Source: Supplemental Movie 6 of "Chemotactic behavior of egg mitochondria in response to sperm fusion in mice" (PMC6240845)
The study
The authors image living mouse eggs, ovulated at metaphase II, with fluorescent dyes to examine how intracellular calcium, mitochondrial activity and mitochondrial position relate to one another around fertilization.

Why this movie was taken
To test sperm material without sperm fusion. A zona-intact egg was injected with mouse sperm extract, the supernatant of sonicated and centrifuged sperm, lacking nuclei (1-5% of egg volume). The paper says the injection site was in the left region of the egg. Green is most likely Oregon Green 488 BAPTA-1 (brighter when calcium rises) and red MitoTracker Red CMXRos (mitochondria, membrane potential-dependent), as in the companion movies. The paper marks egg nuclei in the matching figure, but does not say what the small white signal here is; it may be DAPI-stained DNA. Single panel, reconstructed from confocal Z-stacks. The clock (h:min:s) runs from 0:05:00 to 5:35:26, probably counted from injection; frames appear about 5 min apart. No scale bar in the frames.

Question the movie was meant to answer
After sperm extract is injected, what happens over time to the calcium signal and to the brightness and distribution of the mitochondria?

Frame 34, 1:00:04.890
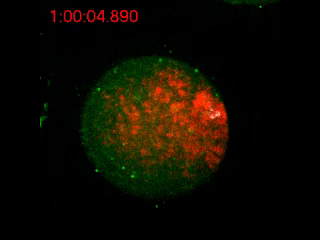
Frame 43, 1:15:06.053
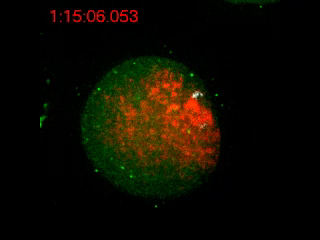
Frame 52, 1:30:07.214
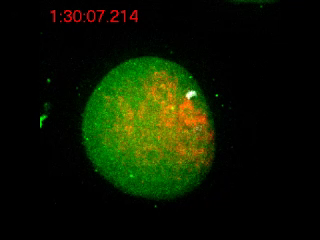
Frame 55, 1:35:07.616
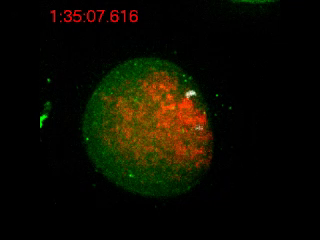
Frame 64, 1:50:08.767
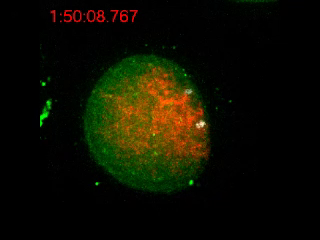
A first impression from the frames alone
The egg's profile retracts mainly on the chromosome side, starting before chromosome separation and well before polar body formation. The injection-side edge stays nearly in place while the chromosome-side edge moves inward by roughly a sixth of the egg's original width between about 0:30 and 1:50. The retreat is clearest from about 1:00 and slows before the lobe appears at 2:05. Small extracellular particles first lying at that edge end up clearly outside it. The notes mention flattening and a narrower profile, but not this one-sided, early course. A spindle-side actomyosin contraction could produce it, and so could real volume loss into the perivitelline space or rolling of the egg in depth.

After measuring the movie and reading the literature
Activated egg pulls in on its chromosome side
In one mouse egg injected with sperm extract, the outline drew inward by about a sixth of its width before the polar body appeared, clearly one-sided toward the chromosomes only from about 55 minutes, close to when the chromosomes separated.

The causes proposed by the first reader cannot be tested here: there is no 3D volume, buffer-injected egg, zona image or myosin inhibition, and only one injected egg. What follows is one of one.

A zona-intact mouse egg was injected with sperm extract, completed its second meiotic division and began to push out a polar body at about two hours. Before that, its outline pulled in. The chromosome-side edge moved from x=237 to 209 px between 15 and 105 minutes, about 17% of the egg's width, while the opposite edge shifted about 2 px. By sector, the retreat by 105 minutes is 27 px over the chromosomes against 1 to 5 px elsewhere. Projected area fell 22% and did not recover.

The timing is only partly as claimed. A slow retreat starts at 25-30 minutes, but until about 50 minutes the bottom of the egg recedes as much as the chromosome side, and the fitted direction is 30-45 degrees off the DNA. Clear one-sidedness begins at about 55 minutes, near the speed-up fitted at 48 minutes. Two well-separated chromosome masses are clear at 65-70 minutes, with an ambiguous state just before. Most of the movement therefore runs with or after separation. It slows before the lobe appears at about 125 minutes.

It is not field drift. A particle near the upper right stays fixed while the membrane passes from outside it to 18 px inside. Interior granules mostly shift more the closer they lie to the retreating side, so the egg is compressed from one side. After 105 minutes the whole egg jumps about 10 px upward, and rolling is possible from then on.

The later retreat lies within about 20 degrees of the DNA, which fits a spindle-side cortical pull, but that is inference. A neighbouring egg recedes by roughly 4-5 px over the same period, so the slow early part may be chamber-wide, or shared activation. The rough starting size, about 94 um, is large, so swelling or flattening may be relaxing. Zona-free fertilised eggs lost at most about 5% of area before their polar bodies, so the effect repeats in 0 of 2 measured movies, though these differ in zona, activation and mounting.

The paper never mentions the change, although Fig. 4C displays it. The nearest opened work describes cap protrusion and furrowing over mouse anaphase II chromosomes; human eggs lose about 6% of area after injection. What remains is a broad chromosome-side retreat before the lobe, a new case of known kinds of behaviour.

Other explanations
1. Chamber-wide cause (evaporation or osmotic shift, recovery from injection swelling, or the coverslip ceasing to press): about 27%. For: the neighbour's visible cap falls from 433 px at 15 min to 205 at 80 and 139 at 110, with a threshold scaled to its own brightness, starting at about the same time as the egg's slow phase. By chord geometry that is about 4-5 px of retreat. Read roughly from the Fig. 4C scale bar, the egg starts at about 94 um and ends near 79 um, so it may have begun swollen or flattened. This could explain the slow early phase well. Against: strong one-sidedness after 55 min. The neighbour's injection status is unknown, so shared activation is equally possible.
2. Constant-volume rounding or growth in depth: about 17%. For: only the projection is available. Against, weakly: outside particles at left and bottom hold position, though one at the top moved about 4 px inward.
3. Rolling or drift as the main cause: about 9%. Against: left edge, left-side granules and most outside particles stay within a few pixels to 105 min, and rolling alone does not shrink a near-round outline by 22%. It does affect frames after 105 min.
4. Brightness or threshold artefact: under 2%. Two thresholds agree, and dim frames at 15-55 min are wider than brighter later ones.

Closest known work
Nearest: PMC3179692 (opened, keyword passages): second polar body extrusion in mouse eggs involves protrusion of the cortical cap and a membrane invagination induced by the anaphase midzone; cap protrusion needs calcium and myosin II. Same: calcium-driven shape change over the anaphase II chromosomes. Differs: outward cap plus local furrow; the passages read mention no broad inward retreat or volume loss. Left as possibly new: a broad retreat of the chromosome side lasting about 50 min before the lobe, in one egg.
PMC10310608 (opened, keyword passages): human egg area falls from injection to pronuclear appearance (10,519 to 9,898 um2, about 6%). Same: outline shrinks after injection. Differs: human, smaller, no direction in the passages read.
PMC5429605 (opened, keyword passages): mouse oocytes release their zona attachment and gain volume control after the ovulation trigger. Differs: earlier stage.
PMC8448345 and PMC6168559 (abstracts only): spindle rotation by opposed cortical forces, and post-anaphase protrusion. Not opened.

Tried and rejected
Two threshold levels, to rule out calcium brightness. Granule tracking, to test rolling and translation. Outside-particle tracking, to test field drift: tracks near the right edge switched between particles and were not used, and a top particle moved about 4 px. The clean landmark is in a check from 35 min on; its 25-30 min points locked onto the DNA region and the 110 min point onto a shifted field. A first neighbour measure used an absolute threshold, biased by dimming; the repeat with a relative one still showed retreat. Sector comparison removed the claim that the early slow phase is specific to the chromosome side. Movie 1's first measured frame failed from a bright background. Movies 2 and 3 are zona-intact but last about half an hour; Movie 5 is unfertilised and zona status is not stated in the passages for it; these three were viewed, not measured. Four searches on egg or zygote shrinkage and perivitelline space found no mouse report of a one-sided retreat; they cover titles and abstracts only, so this is weak evidence of absence.

